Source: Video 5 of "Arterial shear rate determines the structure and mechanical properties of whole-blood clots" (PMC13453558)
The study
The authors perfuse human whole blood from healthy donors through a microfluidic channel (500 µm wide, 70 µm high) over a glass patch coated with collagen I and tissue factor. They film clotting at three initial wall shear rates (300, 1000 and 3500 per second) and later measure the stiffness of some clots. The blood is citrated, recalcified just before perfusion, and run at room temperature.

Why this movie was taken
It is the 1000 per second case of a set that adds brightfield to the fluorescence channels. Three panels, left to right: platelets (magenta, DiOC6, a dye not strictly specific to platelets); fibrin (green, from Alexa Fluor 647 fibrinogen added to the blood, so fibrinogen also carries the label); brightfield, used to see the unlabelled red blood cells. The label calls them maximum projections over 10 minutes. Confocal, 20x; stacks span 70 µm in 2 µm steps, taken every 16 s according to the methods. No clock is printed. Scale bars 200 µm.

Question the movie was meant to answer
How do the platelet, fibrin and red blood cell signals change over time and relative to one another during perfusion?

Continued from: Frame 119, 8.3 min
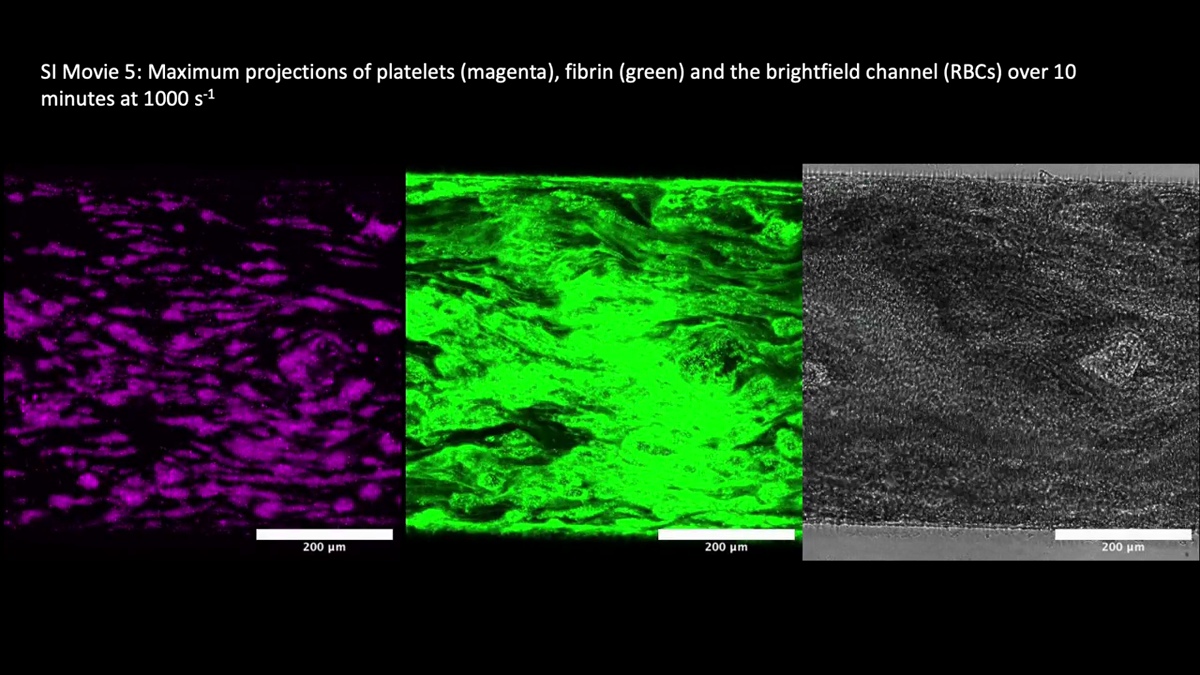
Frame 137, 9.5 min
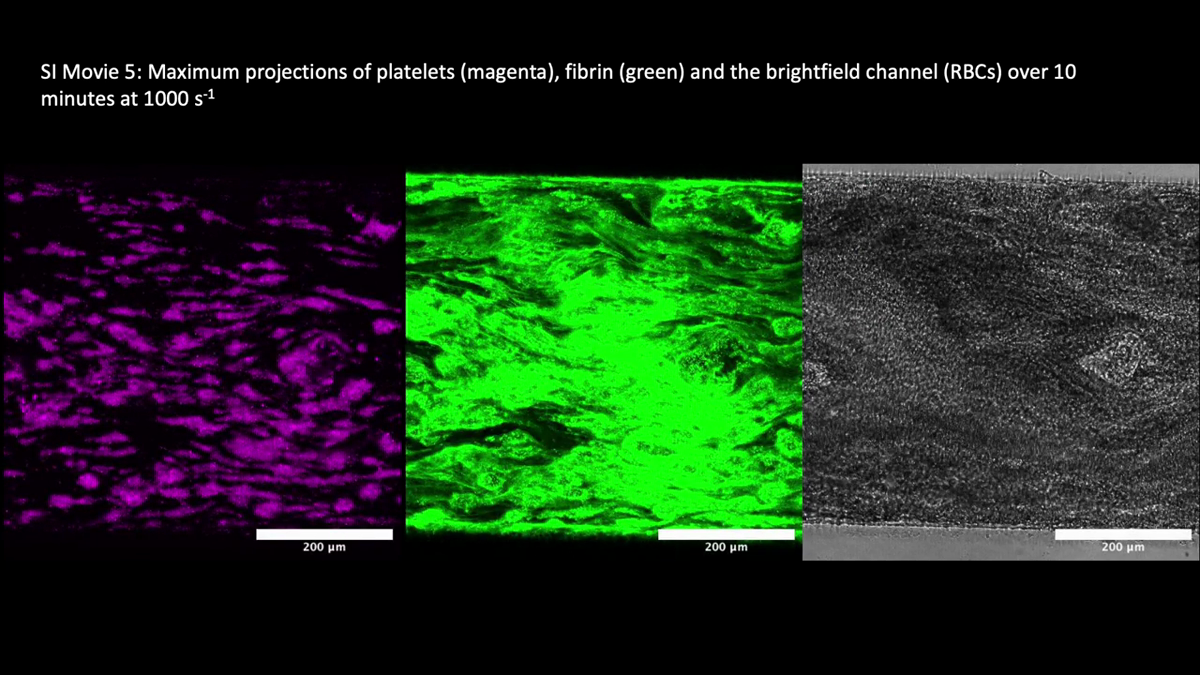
The clot shows no visible change for about 70 s: platelet strands, the broad fibrin clot, the strands entering the dark gap and the oblique red cell bands all keep their outlines. This differs from earlier held views, because at least four 16 s stacks should fit here, and flowing red cells should have reshuffled in each.

One reading is that the clot has occluded the channel and locked the red cells in place. However, thrombin in stagnant blood should keep converting fibrinogen, so the dark gap and lanes would be expected to fill, and platelets may still contract. None of this is visible, and even faint isolated platelet specks look the same. The movies at 300 and 3500 per second also stop changing at or just before this point, which different clots would not do together, so the final acquisition is almost certainly being held on screen.

The stillness therefore shows neither occlusion nor a fibrin plateau. The last supported state is a broad, fibrin-rich clot that outgrew its platelet deposits, with some red cells probably held within it but their firm trapping unproven.

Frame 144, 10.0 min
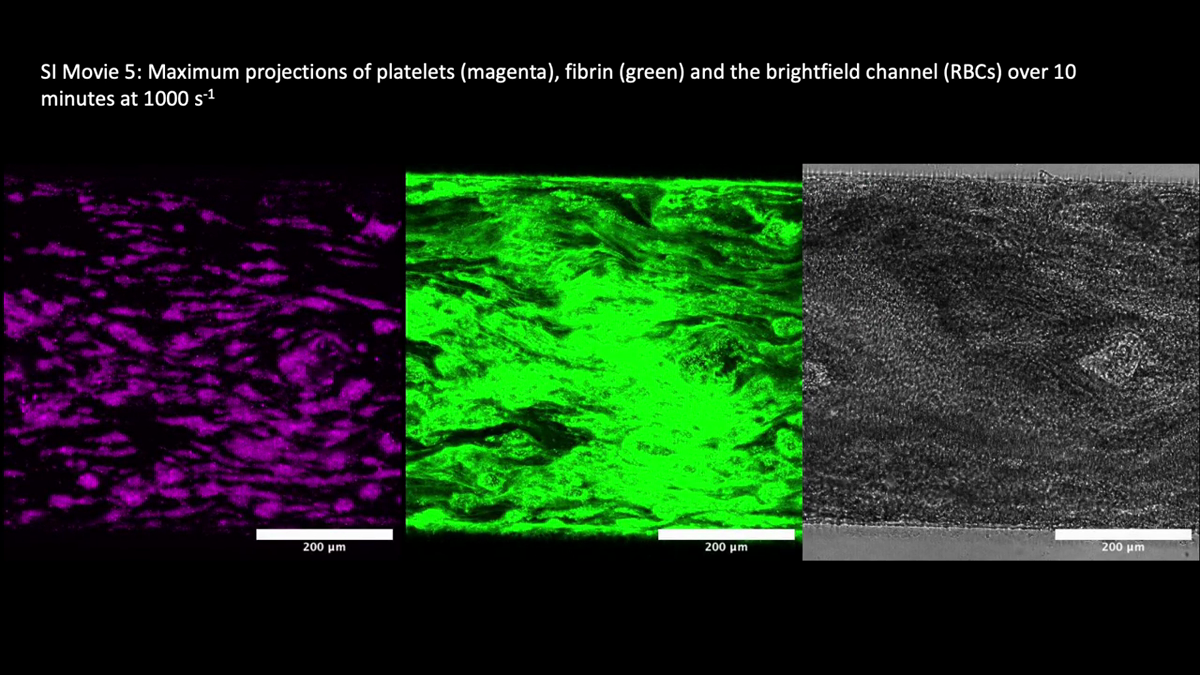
The clot again shows no visible change. The platelet strands, the broad fibrin clot, the dark platelet-poor gap and the oblique red cell bands are the same as at 9.5 min, down to isolated platelet specks. The last acquisition is therefore probably still being held, and the stillness does not show occlusion, a fibrin plateau or an end to platelet contraction. Because the first view was also held until 2.4 min, times worked out from frame number do not match perfusion time: all eighteen steps of clot growth fall between 2.4 and 8.3 min. Their order is unaffected.

That order is platelet capture and growth with fibrin(ogen) label rising alongside; then fibrin accelerating on the deposits while platelets kept accumulating; then, from about 6.9 min, fibrin spreading far beyond the deposits after platelet signal had levelled off. This fits platelet deposits serving as sites where thrombin is made or retained. Red cell patterns changed only after fibrin had spread and partly stayed put in the last views, which suggests that the clot altered flow and held some cells, though firm trapping remains unproven.

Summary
Collagen captures platelets, while tissue factor starts thrombin generation and thus fibrin formation. Flow supplies both systems but dilutes thrombin. The first view, held on screen until 2.4 min, shows a few platelet aggregates with punctate fibrin(ogen) label among evenly distributed red cells; it gives no measure of lag. From the next view on, platelets were captured at fixed sites and built strands along the flow axis. Fibrin(ogen) puncta rose with them, probably as fibrinogen bound to platelets, early fibrin, or both.

From about 5.1 to 6.5 min both components grew fast. Label filled in and rimmed the deposits, formed tails and lined the side walls, while platelet coverage rose from about 20% to 45% of the patch. The label's gain grew with each stack, which probably marks thrombin-driven fibrin formation. Platelet signal then levelled off at about 47% by 6.9 min, as fibrin spread between deposits and massed into a broad clot by 8.3 min. Red cell texture became coarse, then banded, from 6.9 min, and partly stayed put in the last views, suggesting that the clot slowed blood and held some cells. From 8.3 min the last acquisition was held.

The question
The movie answers partly. Platelet deposits and fibrin(ogen) puncta rise almost together from the first change at 2.4 min. Between 5.1 and 6.5 min both rise, fibrin proportionally faster; label covers more area than platelets by 6.9 min. After that only fibrin keeps rising: about 93% of label area lies over platelets at 5.1 min but only half at 8.3 min. Red cell patterns change last, from 6.9 min. Absolute timing is unreliable: the 18 steps would be about 33 s each if they span the stated 10 minutes, or cover about 5 minutes at 16 s. Brightfield cannot separate held red cells from static fibrin with certainty, fibrinogen shares the fibrin label, projections hide height, display saturation hides late growth, and a single run gives no variability.

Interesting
1. Fibrin lines both side walls from about 5.1–5.5 min with little platelet signal. Slow near-wall flow may retain thrombin, or tissue factor may reach the walls. The pattern is clear; the cause is uncertain. Patterning tissue factor away from the walls, with a thrombin sensor, would test this.

2. Platelet signal grows through the first fibrin surge, then stops by 6.9 min, as label comes to cover most deposits. Fibrin may shield them: modelling calibrated with microfluidic experiments suggests that a fibrin cap keeps flowing platelets from thrombin-rich regions (PMC3681659). Reduced flow, dye limits or overlap in projection could also explain it. I am confident in the plateau, less in its cause. A CD41 antibody, volumetric measurement and a fibrin polymerisation inhibitor such as GPRP would help.

3. Fibrin forms rims and one-directional tails around some deposits by 6.2 min, and a platelet-poor gap stays mostly fibrin-poor in the last view. Deposits may shelter thrombin in their wakes, while the gap may lack coating. The pattern is clear, the mechanism plausible. Map collagen and tissue factor before perfusion, track flow with beads, and reverse flow to see whether new tails switch sides.

